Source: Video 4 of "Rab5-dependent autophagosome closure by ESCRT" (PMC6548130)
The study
The authors use yeast mutants, microscopy and biochemical assays to ask whether ESCRT, a membrane-scission machinery known from endosomes, acts in starvation-induced autophagy, and how it relates to the Rab5 GTPase Vps21.

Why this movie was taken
It follows two proteins over time in living cells that lack Vps21 (vps21Δ); a companion movie films wild-type cells the same way. Green is GFP-Atg8, used as an autophagosome marker; red is Snf7-mCherry, an ESCRT-III subunit. Cells were grown in rich medium, moved to nitrogen-starvation medium (SD-N) for 15 min, then spotted on SD-N agar and filmed by spinning-disk confocal microscopy (three z-planes, 0.6 µm apart; how they were combined for the movie is not stated). Single panel, two colours overlaid. Frames are about 6 s apart for about 25 min; the clock at top right reads h:min:s. Playback is 10 frames per second. No scale bar; cell outlines are not marked.

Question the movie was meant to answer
In starved cells without Vps21, do the Snf7 and Atg8 signals overlap, and if so, when and for how much of the time?

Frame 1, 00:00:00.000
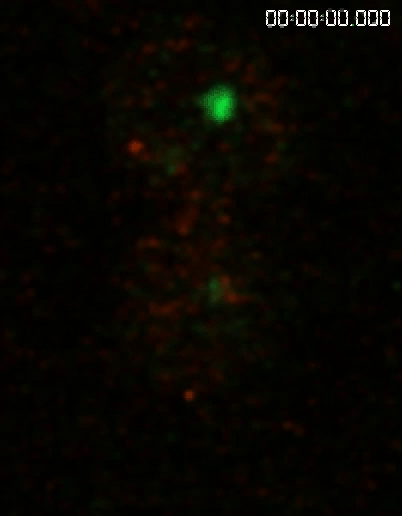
These budding yeast cells are roughly 15 minutes into nitrogen starvation, when they start to digest their own cytoplasm. Normally a cup-shaped membrane, the phagophore, grows beside the vacuole with lipid-anchored Atg8 on it, its rim closes to form a double-membraned autophagosome, and the outer membrane fuses with the vacuole. Sealing the rim requires membrane scission. ESCRT-III, whose main subunit Snf7 polymerises inside narrow membrane necks, does this kind of job at endosomes, so it is a plausible candidate here. The Rab5 GTPase Vps21 is missing, and the movie asks whether Snf7 still reaches Atg8 membranes without it.

At this moment the two proteins are mostly apart. GFP-Atg8 is concentrated in one bright body, so Atg8 has already gathered on autophagic membrane. That body could be a growing phagophore, a finished autophagosome or several clustered together; the image cannot separate these, though Vps21-deficient cells are known from other work to accumulate such structures. Snf7-mCherry forms a few small dim puncta, probably on endosomes, over weak signal close to noise, and none clearly overlaps the bright body. A faint Atg8 patch elsewhere lies beside Snf7 signal, too weak to call recruitment from one frame.

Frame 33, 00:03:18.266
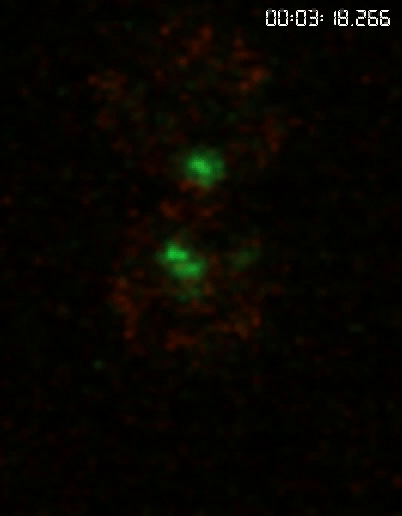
The Atg8 structures are mobile, and two adjoining cells, faintly outlined by diffuse Snf7 signal (perhaps mother and bud), now each contain a prominent one. In the upper cell the original body dims, smaller Atg8 patches appear, and a body then becomes clear near the junction with the other cell; whether it is the same one is uncertain. In the lower cell a bright body appears within about 36 s, near the earlier faint patch. That is fast for building a whole phagophore, so movement into the three imaged planes is more likely. The lower cell already holds more than one Atg8 structure: a second body adjoins the first at 1:44–1:51, arms extend at 1:58, and a small separate body shows near the pole away from the junction from 2:14 to 2:56. The main body is round at 2:26–3:07 and two-lobed at 3:18.

Snf7 does meet the lower body. A bright Snf7 patch lies beside it at 1:25, signal overlaps or abuts it at 1:32–1:51, and signal on its rim recurs in every frame from 2:14 to 2:39, mostly on one side. Contact of about 25 s is compatible with brief ESCRT-III recruitment or a neighbouring endosome, and chance overlap with scattered Snf7 remains possible. It is gone by 2:44.

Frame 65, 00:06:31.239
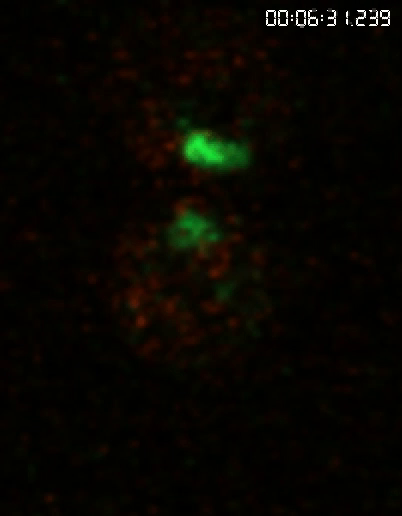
Both cells keep Atg8 concentrated on large autophagic structures that move and change shape without clearly being consumed. In the lower cell, a small extra Atg8 body lies toward the far pole at 3:31 and 3:43–4:01, and the main mass forms two distinct bodies by 3:49. A single compact body follows at 4:24, and two lobes reappear at 5:26. This strengthens the case for several Atg8 membranes loosely grouped. The upper body leaves the junction and brightens, but nearly vanishes at 4:38 and 6:06 and returns as an elongated form by 6:31. Atg8 in both cells drops together at 4:38 and again at 5:55, then recovers within seconds, which points to focus rather than loss of Atg8. No diffuse GFP fills a vacuole-like space, so delivery is not evident, but a weak lumenal signal could be missed.

Snf7 returns often to the lower group, but to changing places. It overlaps one edge at 3:31 and 4:19, then overlaps the cluster most clearly at 5:07–5:14. It only abuts the cluster at 5:20, lies on its junction-facing side at 5:26 and again at 6:00–6:12, and fades by 6:31. Brief ESCRT-III recruitment, a neighbouring endosome and chance contact all remain possible.

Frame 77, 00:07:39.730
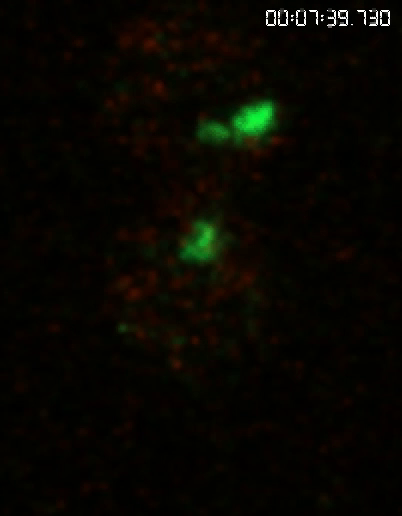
The upper cell now looks as if it too holds more than one autophagic structure. Its main Atg8 body shifts toward the cell's side, alternating between compact and elongated. A separate, smaller Atg8 body is clear by 7:17 and lies against the main one at 7:39. Such fast appearance and approach fits existing membranes moving through the imaged planes better than new phagophore growth. The lower cluster dims around 6:54–7:05 and recovers by 7:39, so its Atg8 was probably out of focus rather than lost to the vacuole.

Snf7 again meets the lower cluster only briefly. A small spot overlaps its dim Atg8 at 6:54. A stronger Snf7 patch then lies beside the cluster at 7:05 and touches its edge at 7:17. By 7:28 a Snf7 patch, perhaps the same one, sits apart from it, and no clear contact remains at 7:39. This favours a mobile endosome passing by over Snf7 held at a closing rim, although short-lived recruitment remains possible at the 6:54 spot.

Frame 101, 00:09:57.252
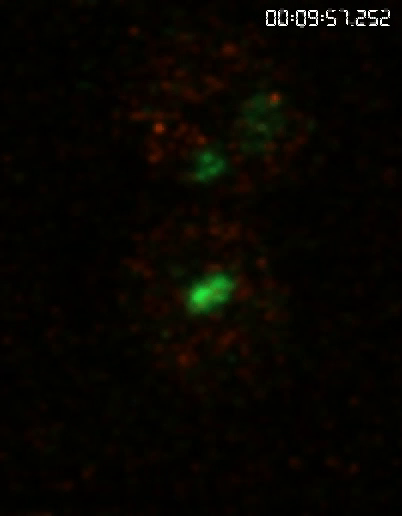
The upper cell's Atg8 lies on at least two separable membrane structures. They run together at 8:03, stand apart by 8:25–8:47, adjoin at 9:10 and part again, so touching has not meant lasting fusion. The lower cluster almost disappears at 7:51–7:57 and is bright again 6 s later, too fast for consumption and rebuilding, so it most likely left focus. The upper side body dims from 9:33 and is a broad, faint haze by 9:57, when its partner, now nearer the junction, is weak too. The lower cluster stays bright meanwhile, so bleaching alone is unlikely. The upper structures have probably drifted out of the imaged planes; Atg8 release or delivery to the vacuole is possible, but this haze alone does not show it.

Snf7 makes its most suggestive contact in this cell on that side body. A spot caps its edge at 9:10 but no distinct spot is there at 9:16–9:27. Signal then overlaps the body from 9:33 to 9:45, most strongly at 9:45, and a punctum sits on the haze's margin at 9:57. The continuous part is therefore only about 12 s, which allows brief ESCRT-III recruitment or a neighbouring endosome. In the lower cell, Snf7 overlaps the cluster for single frames at 8:31 and 8:42.

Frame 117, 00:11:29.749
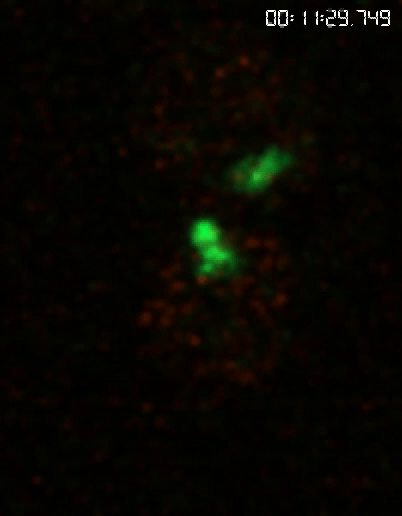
The lower cell's Atg8 cluster meets Snf7 again for several frames. Snf7 overlaps it at 10:26 but not at 10:32, borders its junction-facing side at 10:44, lies strongly within it at 10:56, mixes with its junction-facing half at 11:02–11:07 and caps it as a punctum at 11:13. Close overlap is thus continuous for only about 17 s and changes position, which permits brief ESCRT-III recruitment to one or more rims but does not follow one assembly; nearby endosomes or chance overlap would look the same. The cluster then nearly fades at 11:18–11:24 together with the cap, so the end of the contact is hidden.

At 11:29 the cluster is back as a bright round body joined to an irregular one, nearer the junction. Existing membranes probably came into focus, separated or turned, since the change is too fast for new growth.

The upper cell's Atg8 is almost invisible from 10:26 to 10:56, then an elongated structure returns at 11:02 and a small second body shows across the cell at 11:13. This favours focus loss over vacuolar delivery. Snf7 touches the elongated structure's end at 11:13, with no clear contact at 11:29.

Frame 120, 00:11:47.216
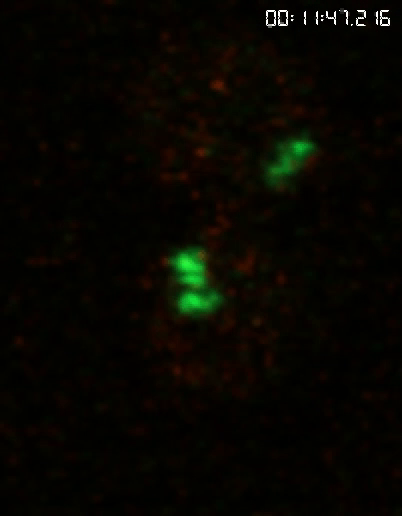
The lower cell's Atg8 cluster behaves as a loose group of membranes that rearranges within seconds. The round and irregular bodies become an elongated form with a bar-like base at 11:35, pack together at 11:40, and spread into two or three bright segments by 11:47 as the group shifts away from the junction. This adds support for several autophagic structures held near one another, although movement during image capture could exaggerate the segmentation. The Atg8 signal stays strong, so nothing suggests that the cluster is being consumed.

The upper cell's structure moves toward the cell's side, fades through 11:40 and is bright again by 11:47, consistent with another excursion out of focus.

Snf7 makes only edge contacts with the lower cluster: on one flank near its base at 11:35, then at its junction-facing end at 11:40 and 11:47, but on opposite corners. Tumbling could carry one attached spot around, but similar puncta are scattered nearby, so separate chance encounters are at least as likely as sustained ESCRT-III recruitment.

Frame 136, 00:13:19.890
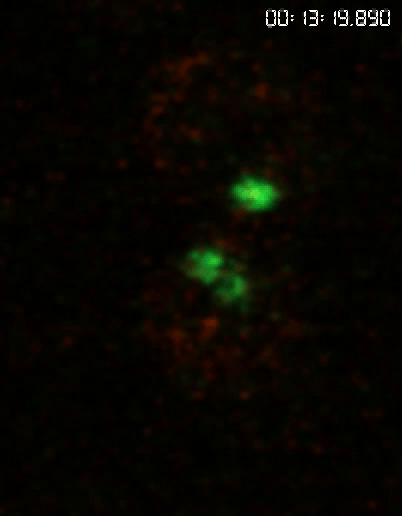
Both cells keep their Atg8 on mobile autophagic membranes, with no evident delivery to the vacuole. In the upper cell, the main structure nearly vanishes by 12:33, returns as a faint elongated body nearer the junction at 12:50, and is compact and bright by 13:19. A second, small Atg8 body across the cell at 12:04–12:16, gone by 12:33, supports more than one structure there.

The lower cluster packs together at 12:04, then mostly shows two joined bodies. It too almost disappears at 12:39, while the upper structure is also weak, and is bright again 6 s later. A brief shift of both cells through focus explains this better than Atg8 loss. By 13:19 both lower bodies are dimmer and one looks hollow, as Atg8 around an autophagosome's edge might, though several small membranes could make the same pattern.

Snf7 contacts stay short and change place: a bright spot in the lower cluster's notch at 11:53, mixed signal there at 12:16, a spot on its edge at 12:45 and in its notch at 12:50. On the upper structure Snf7 overlaps at 12:57 and again centrally at 13:19, but not at 13:02–13:14. Brief ESCRT-III recruitment remains possible, but passing endosomes or chance overlap explain these contacts equally well.

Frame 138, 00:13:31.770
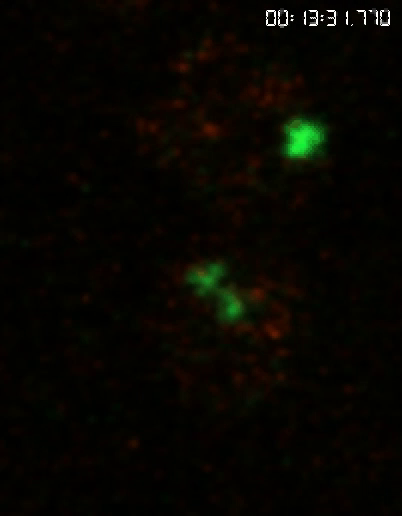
The upper cell's Atg8 body either moves quickly or is replaced in view by another. It is compact near the junction at 13:19, a dimmer, uneven elongated form at 13:26, and by 13:31 a very bright compact body well away from the junction, at the cell's side. Crossing that much of the cell in about 6 s is possible for a loosely held membrane, but this cell seems to hold more than one Atg8 structure, so a second one coming into focus is equally plausible. Neither reading requires new Atg8 recruitment.

In the lower cell, the body that looked hollow is filled and bright 6 s later, which weakens the reading of it as an autophagosome outline. The two bodies stay joined while their brightness fluctuates.

Snf7 still does not settle on either structure. The possible central overlap in the upper body does not persist, leaving weak signal at its edge at 13:26. A Snf7 spot sits in the lower cluster's notch at 13:26, and by 13:31 signal lies mainly beside the cluster, more like passing endosomes than stable ESCRT-III assembly.

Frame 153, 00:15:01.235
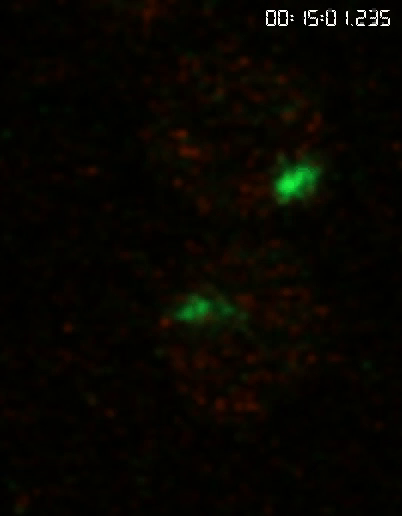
The lower cell's autophagic membranes stay grouped, and Snf7 now overlaps them more convincingly than at the recent edge contacts. Snf7 mixes weakly with the two Atg8 bodies at 14:01, but is mostly beside them at 14:13. It caps the dimmed cluster at 14:30, and from 14:43 to 14:54 the signals overlap, most clearly where the lobes meet at 14:48. By 15:01 the cluster is flattened and dimmer, with Snf7 only near one tip. This contact of about 12 s could reflect brief ESCRT-III assembly at an unsealed rim, but an endosome between the bodies or chance overlap would look the same.

One Atg8 body looks hollow again at 14:13, but not persistently, so an autophagosome outline remains unproven.

The upper cell's Atg8 body stays mostly at the cell's side, but at 14:19 a bright body lies much farther from the junction and by 14:25 is back. It nearly fades at 14:42 and is bright again by 15:01, so it moves quickly and leaves focus, or different members come into view. Snf7 overlaps it weakly at 14:01 and touches its outer edge at 14:48, without lasting association. Neither cell shows evident vacuolar delivery.

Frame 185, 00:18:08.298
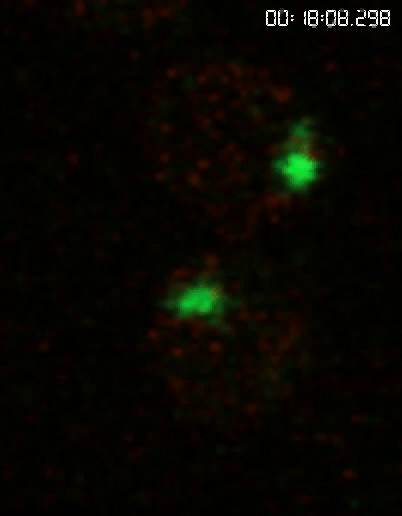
The upper cell's autophagic membranes seem to be gathering into a cluster like the lower cell's. A small Atg8 body appears briefly apart from the main one at 15:19. A faint one is seen again at 16:34 and stays separate through 17:08, a small body adjoins the main one by 17:33, and it is still attached at 18:08. This looks more like tethering or crowding of existing structures than fusion, since they remain distinguishable. The main body becomes brighter from about 16:16 and stays so, through better focus, close packing or more Atg8. With both cells' Atg8 still concentrated, vacuolar delivery is not evident.

Snf7 returns often to the lower cluster, but in different places. A punctum caps its junction-facing side at 15:31, spots flank it at 15:48, signal mixes with that side at 16:05, and weak overlap follows near the centre or a corner. In the upper cell, a Snf7 spot touches the main body at 17:27, and at 17:33 Snf7 lies brightly where the two bodies meet and on the main body's flank, this cell's strongest contact in the interval. It has faded by 17:39, with a fainter spot at 18:03. Brief ESCRT-III recruitment where membranes meet is possible, but nearby endosomes or chance overlap fit equally well; no stable assembly is shown.

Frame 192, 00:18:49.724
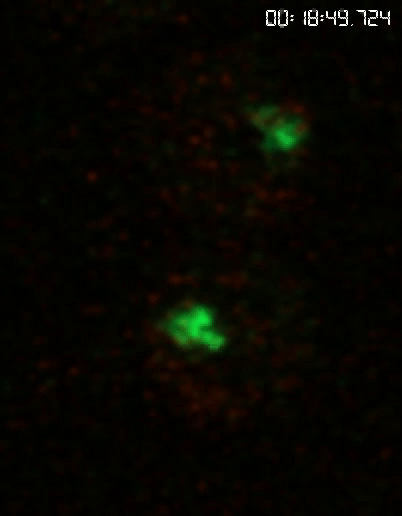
The upper cell's autophagic membranes leave focus and return as a group, which strengthens the idea that they are tethered. The main and smaller Atg8 bodies stay adjoined through 18:19, dim sharply by 18:31, are almost lost at 18:37–18:43, and reappear by 18:49 as a brighter body with a dimmer extension into the cell. Partial recovery within about 6 s argues against vacuolar delivery of the whole group. The lower cluster stays bright, so bleaching does not explain the dip. That cluster shifts away from the junction and opens from a compact mass into lobes with a projecting arm, probably existing membranes spreading or turning.

Snf7 mixes with the smaller upper body at 18:19 and again with the dimmer extension at 18:49, but the dim interval prevents following one assembly. On the lower cluster, a spot touches the side away from the junction at 18:37, leaving only weak signal by 18:43. Brief ESCRT-III recruitment and neighbouring endosomes remain indistinguishable.

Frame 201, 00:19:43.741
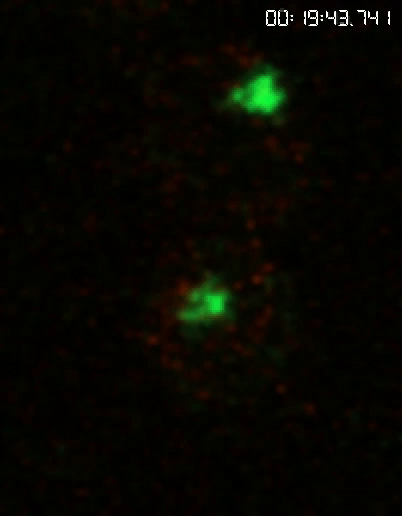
The upper cell's autophagic membranes move as a tethered group, and Snf7 keeps returning to one part of it. The bright Atg8 body and its dimmer extension stay joined through 19:07, appear as a row of segments at 19:18, and by 19:43 are packed into a compact, much brighter mass farther from the junction. Gathering of existing membranes, with better focus, explains this more easily than new Atg8 recruitment within 12 s.

Weak Snf7 mixes with the extension at 18:49, 19:07 and 19:31, but is mainly outside the packed mass at 19:43. Recurrence over about 40 s makes local ESCRT-III assembly plausible, as does a tethered endosome. Strong Atg8 in the overlay could also hide weak Snf7, so its apparent loss is uncertain.

The lower cluster fades by 19:18, when a Snf7 punctum overlaps its edge, then largely recovers by 19:31, favouring focus loss over vacuolar delivery. By 19:43 it has opened into a bright lobe with dimmer arms, with Snf7 again at its margin; whether this is the same assembly is unclear.

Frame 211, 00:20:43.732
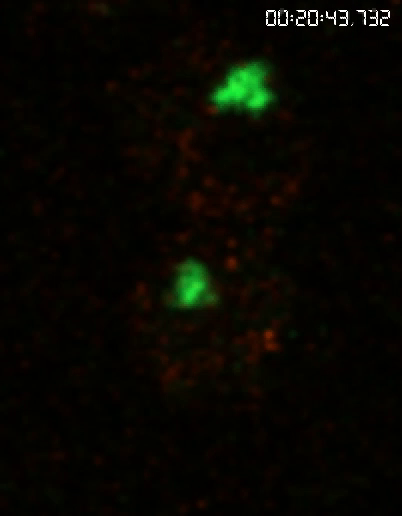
The upper cell's autophagic membranes now hold together in view for a full minute, which supports a persistent cluster rather than a chance crossing of separate bodies. The packed Atg8 mass stays bright while its outline changes, and by 20:43 it spreads into several lobes. A dim centre at 20:01 does not last, so it is weak evidence for an autophagosome outline. The dark space beside the mass, possibly the vacuole, does not fill with GFP, so delivery is still not evident.

The lower cluster loses most of its brightness within 6 s at 19:49, stays dim and fragmented-looking until 20:37, then is compact and bright again at 20:43, nearer the junction. The abrupt loss and return favour a drift out of focus over consumption, although this dim spell lasts about 50 s, longer than most earlier ones.

Snf7 makes no lasting association. Faint overlap tints the upper mass at 19:55 and 20:12, with a clearer spot inside it at 20:20. A distinct Snf7 punctum lies just beside the lower cluster at 20:12, while weaker signal mixes with its opposite end, but neither persists at 20:26. A passing endosome suits the punctum best; brief ESCRT-III recruitment or chance remains possible for the overlaps.

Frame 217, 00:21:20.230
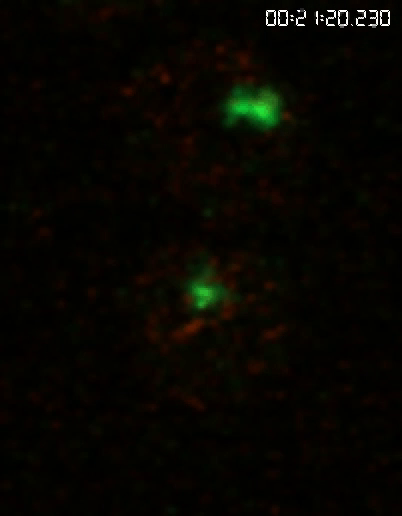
The lower cell's autophagic cluster now has Snf7 on two sides at once, a pattern easier to explain by several Snf7-bearing endosomes around it than by one assembly at a single closing rim. Snf7 sits in the notch on the cluster's junction-facing side at 20:55, borders that side at 21:01, and caps it as a punctum at 21:08–21:14. A second spot appears near the opposite edge at 21:08 and overlaps that edge at 21:14. By 21:20 the cap is gone and a Snf7 streak lies apart from the cluster, beyond that opposite edge. About 20 s of contact on one side still allows brief ESCRT-III recruitment, and separate rims in a cluster could each recruit it.

The upper cell's Atg8 cluster stays together as it shifts slightly toward the junction. It looks mesh-like at 21:14, then is dimmer and two-lobed at 21:20, as expected if packed membranes turn or partly leave focus. The lower cluster is also smaller and dimmer by then, but no GFP spreads into a vacuole-like space.

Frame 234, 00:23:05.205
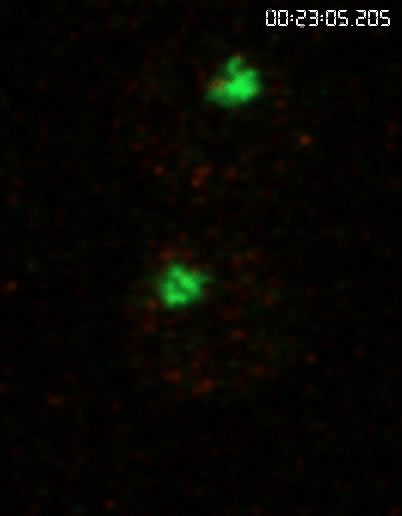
The lower cell's autophagic cluster leaves focus twice and returns, so the smaller, dimmer state at 21:20 was probably not consumption. Its Atg8 fades to a haze by 21:39–21:45, partly returns at 21:52–22:00, is almost lost at 22:11, and is bright again by 22:24 toward the cell's side, too soon for rebuilding from scratch. It returns as a ring-like mesh, then shows projecting arms and separate segments, as expected of several packed membranes turning, although a ring could also be one autophagosome's outline. The upper cluster stays bright through these dips but drops sharply at 22:18, as the lower one recovers, then fluctuates and is mostly dim until 22:59, with full brightness and a projecting arm at 23:05. The two groups therefore move independently.

Snf7 gathers as several puncta along the lower cluster's junction-facing side at 22:00, a spot overlaps its faint Atg8 at 22:06, and weak signal borders or lies within the returning mesh at 22:18–22:29. Overlap afterward is only faint. In the upper cluster, Snf7 tints the centre at 21:39 and one flank at 23:05. The multiple puncta suit neighbouring endosomes; the internal overlap, lasting about 12 s, keeps brief ESCRT-III recruitment possible.

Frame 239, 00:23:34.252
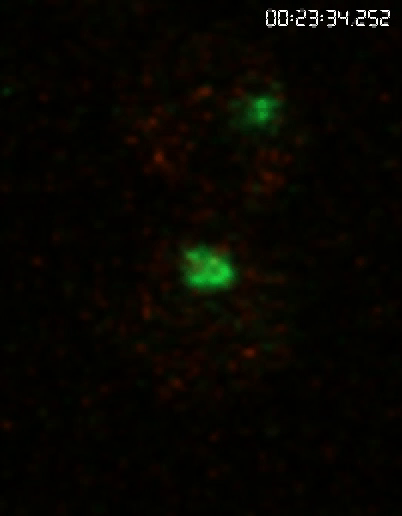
The two autophagic clusters again behave independently, and the upper one dims in steps rather than being consumed at once. Its Atg8 splits into a bright and a dim lobe at 23:11, rounds up by 23:17, weakens, shows two side-by-side segments at 23:28, and is a small, faint body by 23:34, nearer the junction. The lower cluster stays bright, so bleaching alone cannot explain this. Another drift out of focus is likeliest, given earlier recoveries. The dark space beside the upper cluster, possibly the vacuole, does not fill with GFP, so delivery is not evident.

The lower cluster extends an arm at 23:23, then packs together and shifts toward the junction. Snf7 touches its flank at 23:17, is hard to see there at 23:23, borders its junction-facing side at 23:28 and weakly tints its interior at 23:34. A Snf7 streak also abuts the upper cluster at 23:11 but does not persist. These shifting contacts again suit neighbouring endosomes, though brief ESCRT-III recruitment at separate rims remains possible.

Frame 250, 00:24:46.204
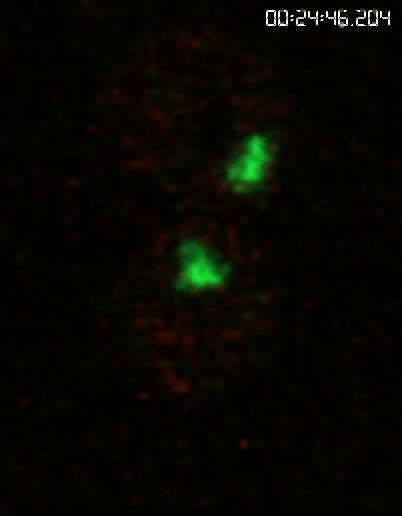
The upper cell's autophagic cluster again comes back, so its stepwise dimming was not consumption. Its Atg8 is almost lost at 23:52, faint at 23:58–24:04 and almost lost again at 24:09. Six seconds later it is bright, branched and nearer the junction; it is dim and farther away again at 24:27, then bright and lobed near the junction by 24:46. Such back-and-forth suits a tethered group moving through focus, or different members coming into view, rather than new Atg8 recruitment. The lower cluster stays in view, changing between compact, mesh-like and roughly triangular forms. About 40 minutes into starvation, both cells still hold concentrated Atg8, and diffuse GFP elsewhere in the cells has not risen over the movie. There is thus no evident vacuolar delivery, consistent with a late block in autophagy.

Snf7 mixes with the lower cluster's dimmer, junction-facing part at 23:58, forms a bright spot on its edge at 24:04 and overlaps its interior at 24:15. It touches the upper cluster's far edge at 24:15 and overlaps its dim Atg8 at 24:34. Neither cluster has clear overlap by 24:46. Recruitment therefore looks brief at most, and neighbouring endosomes or chance overlap remain a sufficient explanation.

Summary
Starved yeast builds Atg8-coated phagophores, seals their rims by membrane scission and delivers the resulting autophagosomes to the vacuole. Here, in two adjoining cells lacking Vps21, the early steps appear to work, since Atg8 gathers on membranes, but no delivery is evident. One bright Atg8 body dominates at 0:00, and each cell has a prominent one by 3:18. The lower cell shows two bodies as early as 1:44, distinct lobes by 3:49, and then repeated packing and spreading. The upper cell shows separable bodies at 8:25–8:47, which adjoin by 17:33 and form a large lobed mass by 20:43. Both are therefore probably loose clusters of autophagic membranes. They dim and return within seconds (upper 18:31–18:49; lower 7:51–8:03, 12:39, 22:11–22:24), sometimes in both cells together (4:38, 5:55), which suggests movement through focus rather than consumption. Both remain bright at 24:46, about 40 minutes into starvation, and diffuse GFP has not risen. Snf7 is mostly faint, short-lived speckle that meets the clusters briefly. Whether these membranes are unsealed cannot be seen, but other work reports that vps21Δ cells accumulate clusters of unclosed autophagosomes outside the vacuole after about 2 h of starvation (PMC9562215).

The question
Largely answered for this pair of cells. Snf7 and Atg8 are mostly separate, with brief, weak overlaps throughout and no period when overlap becomes stable. Clear overlap occurs in about 27% of frames with visible Atg8 in the lower cell and 8% in the upper; matching each Atg8 position with Snf7 from other times gives 14% and 5% by chance. The longest unbroken clear contacts are the lower body at 2:14–2:39 and 10:56–11:13, and the upper side body at 9:33–9:45, no longer than chance alignment produces. In the companion wild-type movie the same measure gives about 55% in both cells, against 16–18% by chance, with contacts of up to about 2 min. Loss of Vps21 therefore greatly reduces sustained Snf7–Atg8 association, although a small excess over chance remains. Exact fractions depend on the cutoff, merged z-planes and display scaling, and one pair of cells per genotype was compared. ESCRT-III assemblies on yeast endosomes last only 3–45 s (PMC5665648), so very brief recruitment could be missed at 6 s sampling.

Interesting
1. The Atg8 bodies behave as groups that change shape yet stay together, especially after 17:33, and remain in view more of the time (over 90% of frames) than wild-type Atg8 (about 60–65%). Stalled autophagosomes may be held together or at the vacuole. Clustering is fairly certain; the tether is a guess. Continued growth is not shown: the upper mass is brightest at 20:43–21:08 but then weakens, and the lower is as large near 4:00 and 12:00 as at the end. A vacuole-membrane marker, full-depth stacks and correlative electron microscopy would test this.

2. Snf7 itself seems dispersed without Vps21. Its brightest spot usually fades almost to surroundings by the next frame, whereas wild-type cells keep bright, compact Snf7 puncta from frame to frame, often against Atg8. Vps21 may therefore be needed for Snf7 to gather on endosomes as well as on autophagic membranes; different expression or display gain could contribute, so confidence is moderate. Matched Snf7 levels, an endosome marker and a Vps4 mutant that stabilises Snf7 would test it.

3. Snf7 is slightly stronger on the lower cluster's junction-facing side, averaging about 15% above the opposite side, a difference absent at the same places at other times. A nearby endosome, repeated failed ESCRT-III assembly, or simply more cytoplasm and less vacuole on that side could explain it; confidence is low. Endosome and vacuole markers would distinguish these.

